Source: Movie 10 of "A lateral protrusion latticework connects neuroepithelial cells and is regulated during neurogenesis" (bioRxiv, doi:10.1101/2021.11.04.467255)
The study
The authors label scattered cells in the chick embryonic spinal cord and film the membranes of their apical endfeet, the cell ends at the lumen-facing side of the tissue, to describe the protrusions found at and just below that surface.

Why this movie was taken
It is part of the description of sub-apical lateral protrusions and nearby cells. Neural tubes were electroporated at stage HH10-12 with pm-mKate2 and three hours later with pm-eGFP, giving a mosaic of cells with one or the other membrane marker; unlabelled cells are not visible. Explants from HH17-18 embryos are viewed en face from the apical side. No drug or mutant is mentioned. Left panel: green, pm-eGFP; middle: magenta, taken to be pm-mKate2; right: merge. Frames are maximum intensity projections of deconvolved image stacks, 15 s apart; the printed clock (min:s) runs from 00:00 to 15:00. No scale bar is visible in the frames seen.

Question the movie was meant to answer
How do the membrane protrusions of labelled endfeet behave over time in relation to differently labelled cells nearby?

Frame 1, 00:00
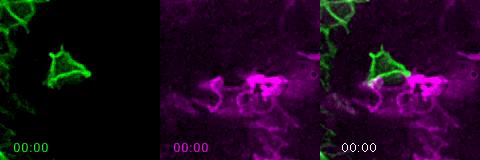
The neural tube wall is a pseudostratified epithelium: each progenitor spans from the basal surface to the lumen, where it ends in a small apical endfoot. In such tissue, cadherin-based adherens junctions and an actomyosin belt normally ring each endfoot, holding neighbours together while nuclei shuttle beneath and endfeet shrink or widen. Just below the junctions, lateral membranes can extend actin-based protrusions, which may let a cell touch neighbours beyond its junctional partners. Mosaic labelling makes these visible, because a process from a labelled cell stands out against unlabelled cells, and two markers can show whether cells meet.

Here a single pm-eGFP endfoot sits apart from a cluster of similarly labelled cells. It is roughly triangular, with membrane signal concentrated along its borders and at its corners, probably where it meets several neighbours. A short, thin process already projects from the edge facing away from the pm-mKate2 cells. Two corners reach pm-mKate2 membrane, and the signals overlap at one; this could be contact, or membranes stacked at different depths in the projection. Between those corners the border bows inward around a space with little label, probably occupied by an unlabelled endfoot. A still cannot show which processes are growing, retracting or stable.

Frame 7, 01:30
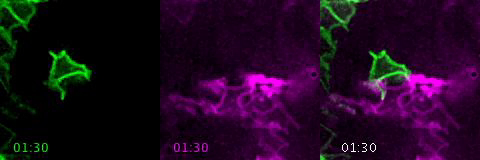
The eGFP endfoot is actively probing its surroundings: within about 45 s it sends a new process from the corner that already overlapped pm-mKate2 membrane. A small nub there at 00:45 lengthens at each step, and by 01:30 it is a tapering finger running along a curved pm-mKate2 border, with the signals partly overlapping. That speed suits actin polymerisation pushing the membrane out, though actin is not labelled. The overlap fits a process following a neighbour's surface, but the projection cannot prove touch.

Other corners behave differently. The one beside the bright pm-mKate2 cluster pushes out a short extension by 00:30–00:45, then pulls it back by about 01:15. The thin process on the far edge shortens early, while a neighbouring corner sharpens into a short spike. The triangular outline barely changes, so protrusion is local and largely independent of endfoot shape, probably because junctions hold the perimeter while membrane below it extends and withdraws.

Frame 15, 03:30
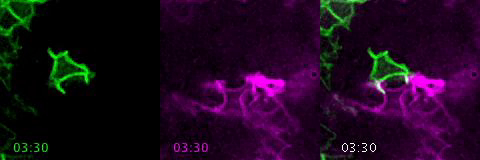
The endfoot now reaches around its unlabelled neighbour from both sides. The finger that grew by 01:30 is still long at 02:30, lying along the curved pm-mKate2 border, then loses roughly a third of its length by 03:30 without disappearing. Its overlap with pm-mKate2 persists as it shortens, which fits a process sliding along a cell-cell interface, though stacked membranes remain possible.

At the corner beside the bright cluster, the cell sends out two branches by 02:15. One points straight toward the cluster, is clearest at 02:30–02:45, and fades to a faint nub by 03:15–03:30. The other bends along the unlabelled cell's edge and persists to 03:30, overlapping pm-mKate2. One corner can therefore support protrusions with different lifetimes, perhaps because contact or local actin assembly stabilises one of them; neither is labelled.

The far-edge spike also lengthens modestly, away from pm-mKate2 cells, so protrusion does not require a pm-mKate2 neighbour. The endfoot outline stays roughly triangular throughout.

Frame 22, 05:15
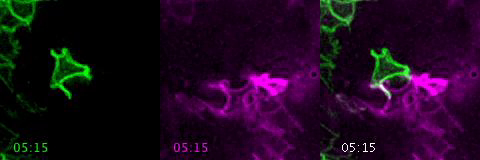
The endfoot reuses the same route: the finger that had shortened by 03:30 stays short until about 04:30, then re-extends from about 04:45 and by 05:15 bends along the same curved pm-mKate2 border, still overlapping it. It never withdrew completely, so a standing protrusion is being shortened and lengthened again, probably by changes in local actin assembly, along a path guided by the neighbouring cell surface. The bend supports guidance better than overlap alone, though depth remains unresolved.

The corner beside the bright cluster does the opposite. Its branch along the unlabelled cell holds until 04:30, then collapses to a rounded tip by about 05:00, so its apparent stability was temporary despite the pm-mKate2 overlap.

On the far side, a second spike rises to a peak near 04:45, while the older one hooks, and both shorten to blunt knobs by 05:15. The corners are thus out of phase, which argues for local control rather than one cell-wide pulse.

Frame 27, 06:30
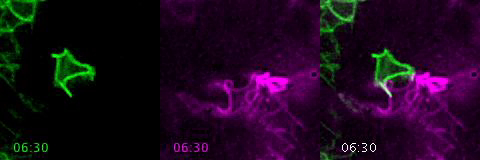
The endfoot now holds its longest process steady while another corner restarts. The finger that had re-extended by 05:15 keeps roughly the same length through 06:30, but its bend relaxes into a straighter taper. It still overlaps pm-mKate2 membrane, and the curved border beyond its tip also straightens. The two may be mechanically coupled or held along a shared interface. However, the endfoot and the nearby pm-mKate2 cells also shift together here, so wider tissue movement could contribute, and the projection cannot exclude separate membranes at different depths.

The pm-mKate2 membrane is active too: a small bump beside the finger's base becomes a loop by 06:15–06:30, so remodelling here is probably not one-sided.

Beside the bright cluster, the corner that had collapsed sends out a new spike by 05:30. The spike is clearest at 05:45–06:00, angled toward the cluster, then shortens and turns along the unlabelled cell's edge by 06:15. This return to an earlier route strengthens the case for reusable protrusion sites. On the far side, one blunt knob extends sideways by 06:15 while its neighbour shrinks to a pointed corner.

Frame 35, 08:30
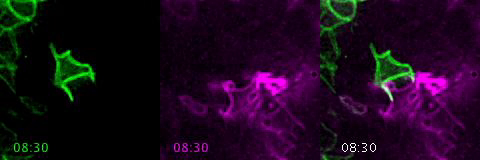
The endfoot now makes its longest reach so far away from the pm-mKate2 cells. A far-edge corner that had stayed a short knob until 07:45 sends out a thin process by 08:15, which swings more upright by 08:30. It crosses unlabelled territory without reaching the other eGFP cells. Such fast growth fits a burst of actin assembly, and again no pm-mKate2 neighbour is needed.

The finger on the opposite side persists and lengthens by 08:15 to its longest so far, curving again by 07:15–07:45 as the pm-mKate2 border beyond its tip curves too. Bending together after straightening together fits mechanical coupling, but a shared interface carried by tissue movement, or stacked membranes, could look similar. The pm-mKate2 loop at its base also persists, so it was not a brief ruffle.

Beside the bright cluster, the spike withdraws almost fully by 07:45 while a small bump appears on the corner's other side. By 08:15 a faint, thin process returns along the unlabelled cell's edge, then shortens to a short tip by 08:30: another use of that route. The bump remains, so the end facing the cluster begins to look squared rather than pointed while the rest of the endfoot stays triangular.

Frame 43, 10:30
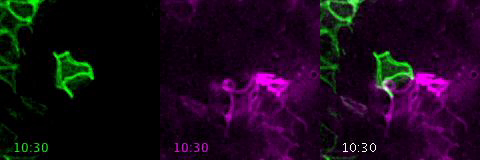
The endfoot keeps its long far-edge process until it collapses late in this interval, while the pm-mKate2 side keeps remodelling. That process fluctuates, is longest at 09:15, is still thin and extended at 10:00, and is a stub by 10:15. Lasting about two minutes and then collapsing within one or two frames fits actin support that is local and temporary, though loss of an unseen attachment to an unlabelled cell could also release it. Beside the bright cluster, a short pointed tip remains along the unlabelled cell's edge, overlapping pm-mKate2, and the bump behind it becomes a distinct shoulder by 09:15–10:15, so the endfoot gains a fourth corner.

The finger along the pm-mKate2 border shortens modestly but outlasts the far-edge process. Longer life there hints that the shared interface stabilises it, but the earlier collapse of an overlapping branch shows overlap alone is not enough.

From about 09:15–09:30 the pm-mKate2 membrane past the finger's tip extends its own spike, pointing away from the eGFP endfoot. The loop at the finger's base becomes a clear ring, and at 10:00–10:15 a knob rises from it toward the endfoot, whose border beside it dents inward; both relax by 10:30. This may be a brief push by one membrane against the other, or both following the same interface. The pm-mKate2 border also bows more deeply around the unlabelled space, so the neighbours are not just a passive track.

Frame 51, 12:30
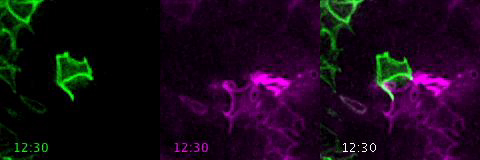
The endfoot opens a new site of outreach while keeping its long-lived finger. Near the bright pm-mKate2 cluster, the shoulder that had become a fourth corner squares off further by 11:30, then rises into a spike by 12:00 that is sharper at 12:15 and persists at 12:30. It points away from the cluster into unlabelled territory, probably through newly focused actin assembly. The short pointed tip beside the cluster lasts until about 11:30, then blunts as the shoulder spike emerges, so outreach seems to shift between these adjacent corners.

On the far edge, two short tips splay sideways around 11:15, then shorten to blunt corners, again out of phase with the new spike. The finger thins and lengthens briefly at 11:15 but otherwise changes little, still overlapping pm-mKate2, which further supports local stabilisation there.

Past its tip, the pm-mKate2 spike shortens around 11:45 and is longer again by 12:30, while the finger barely changes. These two protrusions therefore need not extend and retract together, even if their membranes are coupled.

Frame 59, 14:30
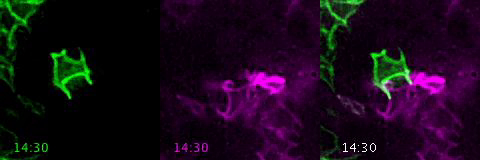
The endfoot switches to outreach at several corners at once. The shoulder spike stays short until about 13:30, then grows into a thin process by 14:15, again into unlabelled territory. By 14:00–14:30 the corner beside the bright pm-mKate2 cluster, blunt since about 12:00, has sent a process along the unlabelled cell's edge, its tip overlapping pm-mKate2, and a far-edge corner sharpens sideways. This near-synchrony tempers the earlier argument from out-of-phase corners: a shared signal or tension change could contribute, although the finger persists with only modest changes in length, so local control probably still matters. The endfoot's outline also widens by roughly a tenth, mostly after 13:30, which could reflect relaxed apical tension or changed pull from neighbours.

With the finger, the renewed process again flanks the unlabelled neighbour from both sides, as at 03:30. The border between the far-edge corners and the shoulder bows inward, perhaps because an unlabelled neighbour presses in or the corners are pulled.

Past the finger's tip, the pm-mKate2 spike fades and shortens by about 13:45, and by 14:30 that membrane curls into a hook on another side. The finger outlasts this loss, so it does not depend on that spike.

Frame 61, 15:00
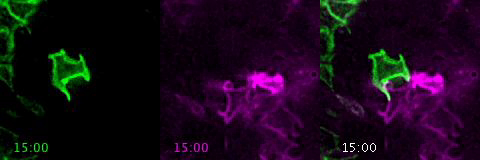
The endfoot pulls back two of its recent processes together while keeping its long-lived finger. The shoulder spike shortens to a thicker stub, mostly by 14:45, and the process beside the bright pm-mKate2 cluster thins little at first, then collapses into a blunt corner by 15:00. Because these neighbouring corners also extended at about the same time, they may share a local actin or tension change. The endfoot's outline keeps widening as they retract, so some of their membrane may be folding back into its edge, though apical relaxation could widen it too. The change does not govern the whole endfoot, since the sideways far-edge tip persists and the finger holds its length.

The finger still overlaps pm-mKate2 membrane, which continues past its tip. There the neighbour's hook sharpens by 14:45 and becomes a pointed V by 15:00, so that site, like the endfoot's corners, can reform a projection after losing one. Over the movie, short-lived probing coexists with one durable, adjustable process along a differently labelled cell. Contact probably helps stabilise it, but this projection cannot establish contact, adhesion or signalling.

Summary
Neuroepithelial progenitors meet the lumen through apical endfeet, normally held together by junctions and actomyosin, while sub-apical membranes can extend probably actin-driven protrusions. Here one pm-eGFP endfoot repeatedly probes from its corners. A finger grows along a curved pm-mKate2 border by 01:30, loses about a third of its length by 03:30, re-extends along that route by 05:15 and persists to 15:00, never fully withdrawing. Other processes are briefer: branches beside the bright pm-mKate2 cluster form by 02:15, collapse by about 05:00 and later reform. A far-edge process reaches into unlabelled territory by 08:15, lasts about two minutes and is a stub by 10:15. The roughly triangular endfoot gains a fourth corner by 09:15–10:15, which sprouts a spike by 12:00. Several corners extend together by 14:00–14:30 and two retract by 15:00, while the endfoot widens from about 13:30. pm-mKate2 membranes also remodel, forming a loop by 06:30, a spike from about 09:15 and a pointed V by 15:00. Protrusion sites therefore appear reusable, with mostly local control.

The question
The movie answers partly. The labelled endfoot extends, bends and withdraws processes over tens of seconds to minutes, both toward pm-mKate2 cells and into unlabelled territory (08:30, 12:30), so no pm-mKate2 neighbour is required. Its longest-lived finger overlaps a pm-mKate2 border and follows its curve (01:30, 05:15, 08:30, 15:00). It lasts over 14 minutes, against a median lifetime of about 4 minutes, with wide spread, for progenitor protrusions along the whole apicobasal axis in mouse spinal cord (PMC11789279). With a second process, it flanks an unlabelled space at 03:30 and 14:30. However, another overlapping branch collapses by 05:00, so overlap does not guarantee stability. Maximum projections cannot prove contact or place protrusions below the junctions, unlabelled neighbours are invisible, and one endfoot cannot show what is typical.

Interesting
1. The finger and the pm-mKate2 border beyond its tip straighten and curve together (06:30–07:45). This could mean mechanical coupling through adhesion, but the endfoot and these neighbours also shift together from about 04:00 to 07:00, so tissue movement could contribute. Confidence is moderate for the shared movement and low for adhesion. Three-dimensional tracking, labelled N-cadherin and laser cutting of the finger would test it.

2. A pm-mKate2 bump at the finger's base becomes a loop by 06:30 and a clear ring by 10:30, still visible at 15:00; at 10:00–10:15 it raises a knob as the endfoot's border dents beside it. It could be a membrane fold, a small process seen end-on or the start of membrane uptake. Confidence is high for the ring, moderate for the matched dent and low for its identity. Unprojected stacks, electron microscopy and endocytic markers could distinguish these.

3. The shoulder becomes a fourth corner, then extends and retracts alongside a neighbouring corner as the endfoot widens (09:15–15:00). This could reflect changed neighbour contacts or shared local tension. Confidence is moderate for the timing and low for the cause. Junction, myosin and actin reporters, with local optogenetic RhoA or Rac activation, would test it.

